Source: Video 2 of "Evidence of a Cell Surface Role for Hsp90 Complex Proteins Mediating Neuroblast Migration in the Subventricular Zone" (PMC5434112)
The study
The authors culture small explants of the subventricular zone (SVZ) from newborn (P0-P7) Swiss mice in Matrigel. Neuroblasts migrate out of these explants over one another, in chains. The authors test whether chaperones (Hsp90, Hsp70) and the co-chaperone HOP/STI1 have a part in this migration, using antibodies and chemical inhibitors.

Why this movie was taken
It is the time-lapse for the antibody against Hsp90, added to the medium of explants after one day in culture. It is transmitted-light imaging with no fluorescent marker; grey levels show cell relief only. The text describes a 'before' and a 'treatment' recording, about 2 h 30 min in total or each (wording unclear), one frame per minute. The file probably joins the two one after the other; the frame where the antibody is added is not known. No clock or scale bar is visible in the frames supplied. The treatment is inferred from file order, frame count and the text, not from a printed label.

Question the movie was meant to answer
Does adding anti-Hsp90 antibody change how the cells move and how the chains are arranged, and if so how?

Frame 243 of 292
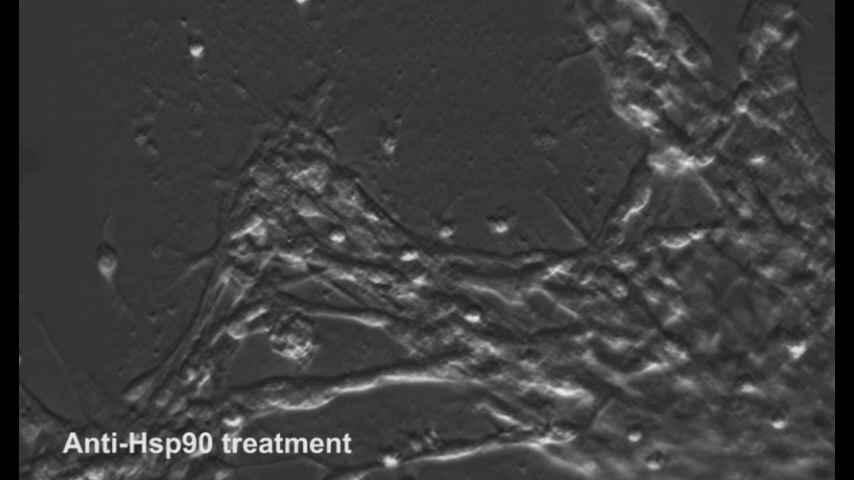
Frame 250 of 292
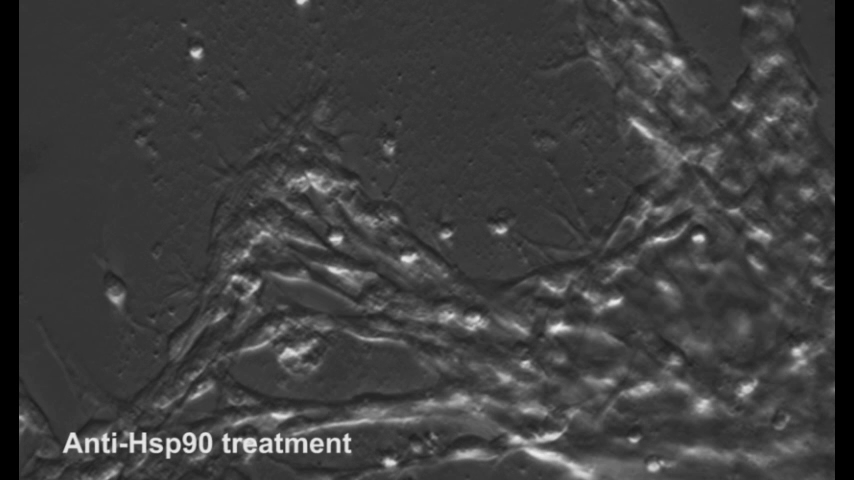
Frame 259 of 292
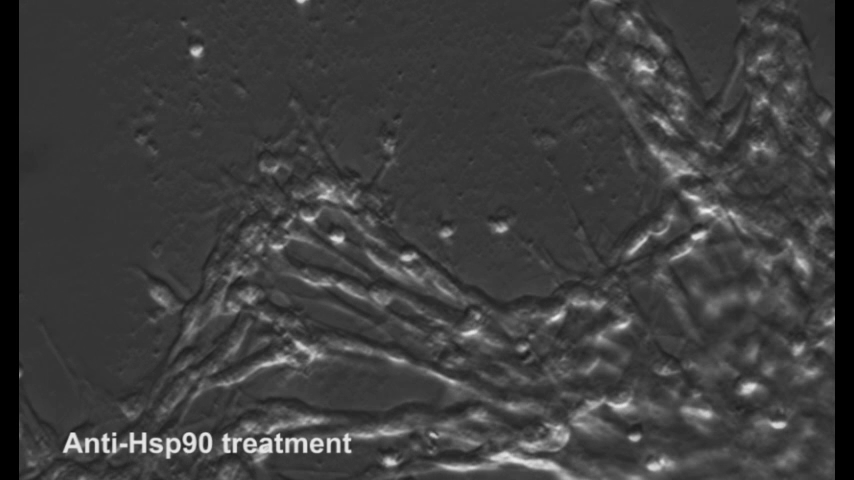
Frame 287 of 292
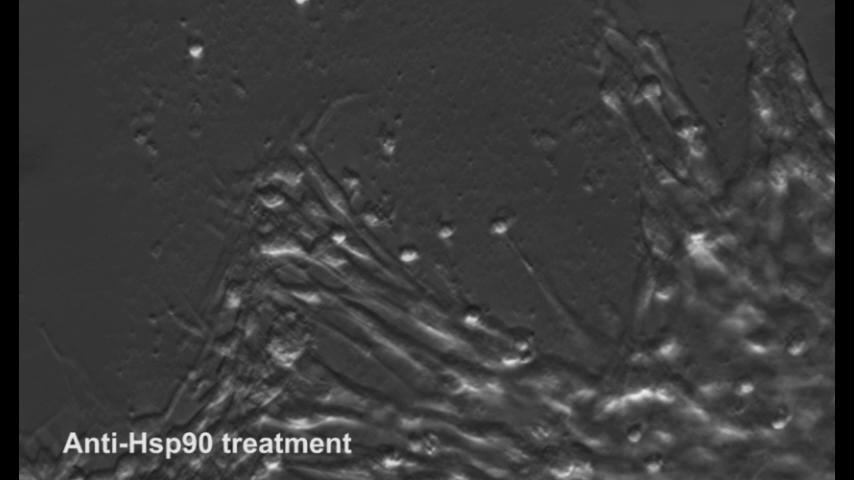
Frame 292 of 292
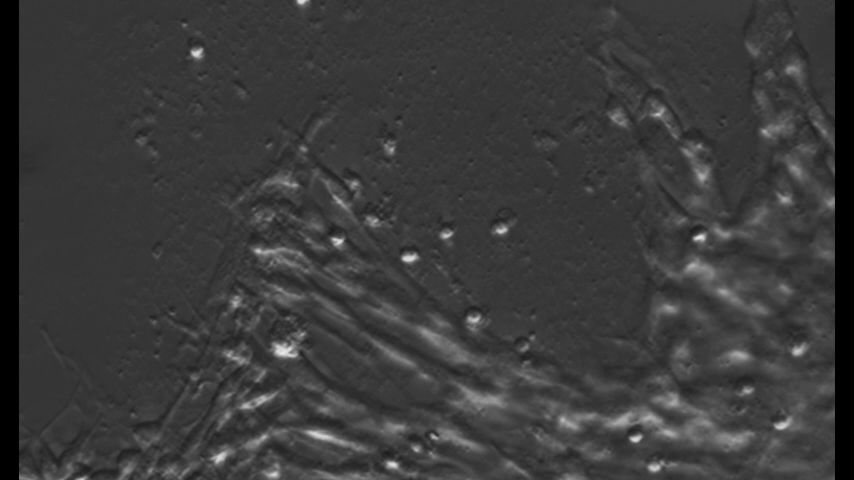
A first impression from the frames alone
Retreating neuroblasts leave the focal plane while embedded bodies stay sharp, so retreat may be a three-dimensional lift-off or mounding. Seen: from about 243, and clearly at 267-292, the cords and dense mass blur, while the small fixed bodies, gel texture and some flank cells stay crisp. A simple focus drift should blur the bodies too. Inference: cells are moving in depth, either because taut cords lift off the layer holding the bodies or because cells pile into a mound at the base. The earlier notes treated the blur as an imaging limit; it may be part of the response. It would also make in-plane speed after about 260 look too low. Part of the mass is already soft at 150, so the focus set when the label changes also contributes.

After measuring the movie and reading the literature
Retracting cell mass blurs while gel stays sharp
In one anti-Hsp90 movie, the retracting cell mass and its base (2 of 6 regions measured) go soft late on while specks in the gel stay sharp, so these cells probably lie at a different depth; the height change and its cause are untested.

No z-stack and no isotype time-lapse exist for this culture, so neither cell height nor a link to anti-Hsp90 can be tested. What can be tested is whether cells lose sharpness while the gel does not. They do, in part of the field of the one movie available.

Counting moving structures only, 2 of 6 cell regions soften late: the right mass, to 0.685 of its earlier value (95% 0.635-0.708), and the base, to 0.876. The cords, apex, flank and upper-right chain do not, and noise correction leaves the cords unchanged. A static measure is less kind: it shows the cords softening, but the apex too. With bodies masked, the cords grade from sharp at the tip to soft at the base, as they look by eye, yet most of that gradient was in place by 148-205, long before frame 243.

The first reader argued that a focus drift should blur the round bodies. It need not: just after the label changes every cell goes soft while the isolated body keeps its edge. Of 14 body sites, 12 keep their edge late and 2, both in the mass, do not. Gel pits are the better gauge. They sharpen until about 225 and then hold within about 0.05 from 241 to 292, where a one-pixel blur would cost about 0.3. The reference comes from those late frames, and drift within the depth of field would be missed. Uniform drift alone is still an awkward fit to a regional loss.

The likeliest reading is that retreating cells thicken or pile up toward the explant. The microscope is inverted, so crisp bodies beneath the mass fit cells lying above them; that sign is inferred. Peeling of the cords from the gel is not shown.

No other movie copies it clearly (0 of 3). In the anti-STI1 movie chains compact largely in focus, but its moving-part ratio falls in all three bands, so it is not a clean negative.

The source reports compact masses and collapse toward explants but, in the passages and the two treatment figures I opened, no depth change. Retracted cells going out of plane and moving rearward are already described for aggregates in DIC (PMC11285874). What is left as new is the setting. The practical point is modest: after about 240, movement in the right mass and base should not be read as flat.

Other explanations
1. Focus drift alone. For: at 144-147 all cells go soft while the body keeps gradient ~33, so bodies are poor gauges; focus crept toward the gel plane until ~225; apex softens late by static ratio; pit gain is flat near best focus, so a drift within the depth of field would be missed. Against: pits steady 241-292 while right mass keeps falling; 4 of 6 regions unchanged by moving parts. 0.15 alone; contribution likely.
2. A wedge already thick or tilted, with thicker tissue carried into view by in-plane retreat. For: soft base at 148-160, slope already -0.023. Against: right band was as sharp as the rest before the label (0.435) and 0.411 at 166-185. 0.3, overlapping with piling.
3. Compaction hiding cell borders, without depth change. For: the paper describes it; Video 1 compacts largely in focus. Against: broad blurred outlines at 275-292. 0.15.
4. Motion blur or compression. Against: late frame-to-frame change is the lowest in the file, and pits are sharp in the same frames. <0.03.
5. Scattering by thick tissue. Against: most bodies in the mass look sharp; for: 2 of 6 measured there lost edge. 0.05.

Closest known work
Nearest: PMC11285874 (opened), cell aggregates on micropatterns in DIC: retracted cells go out of plane, read as moving up from the gel, and flow rearward to the aggregate. Same: loss of focus with rearward movement. Differs: engineered pattern, not SVZ neuroblasts, no antibody, cyclic. It cites dewetting papers that I did not open. Left as new: only the setting (SVZ explant in one anti-Hsp90 movie), with height unmeasured.
PMC8129100 (opened): neuron-led aggregation and contraction in three dimensions over days; no chain retreat.
PMC4333314 (opened): blocked field stops SVZ chain migration; cells leave singly.
PMC12442610 (opened): spheroid wetting; little bearing found.
PMC5434112 (opened): the source; compaction and collapse, no depth change in what I read.

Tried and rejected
Bodies as the sole focus test: insensitive to the refocus at 144-147 and contaminated by passing cells, 12 of 14 preserved. Lower-left gel window: cell-covered early. Flank static ratio: touches label. Lift of cords by moving parts: null. Strand width as ramp evidence: erratic at 284-292. Middle-window phase correlation: unusable. Not done: bias of in-plane speed, per-cell tracking through defocus; no calls remained.

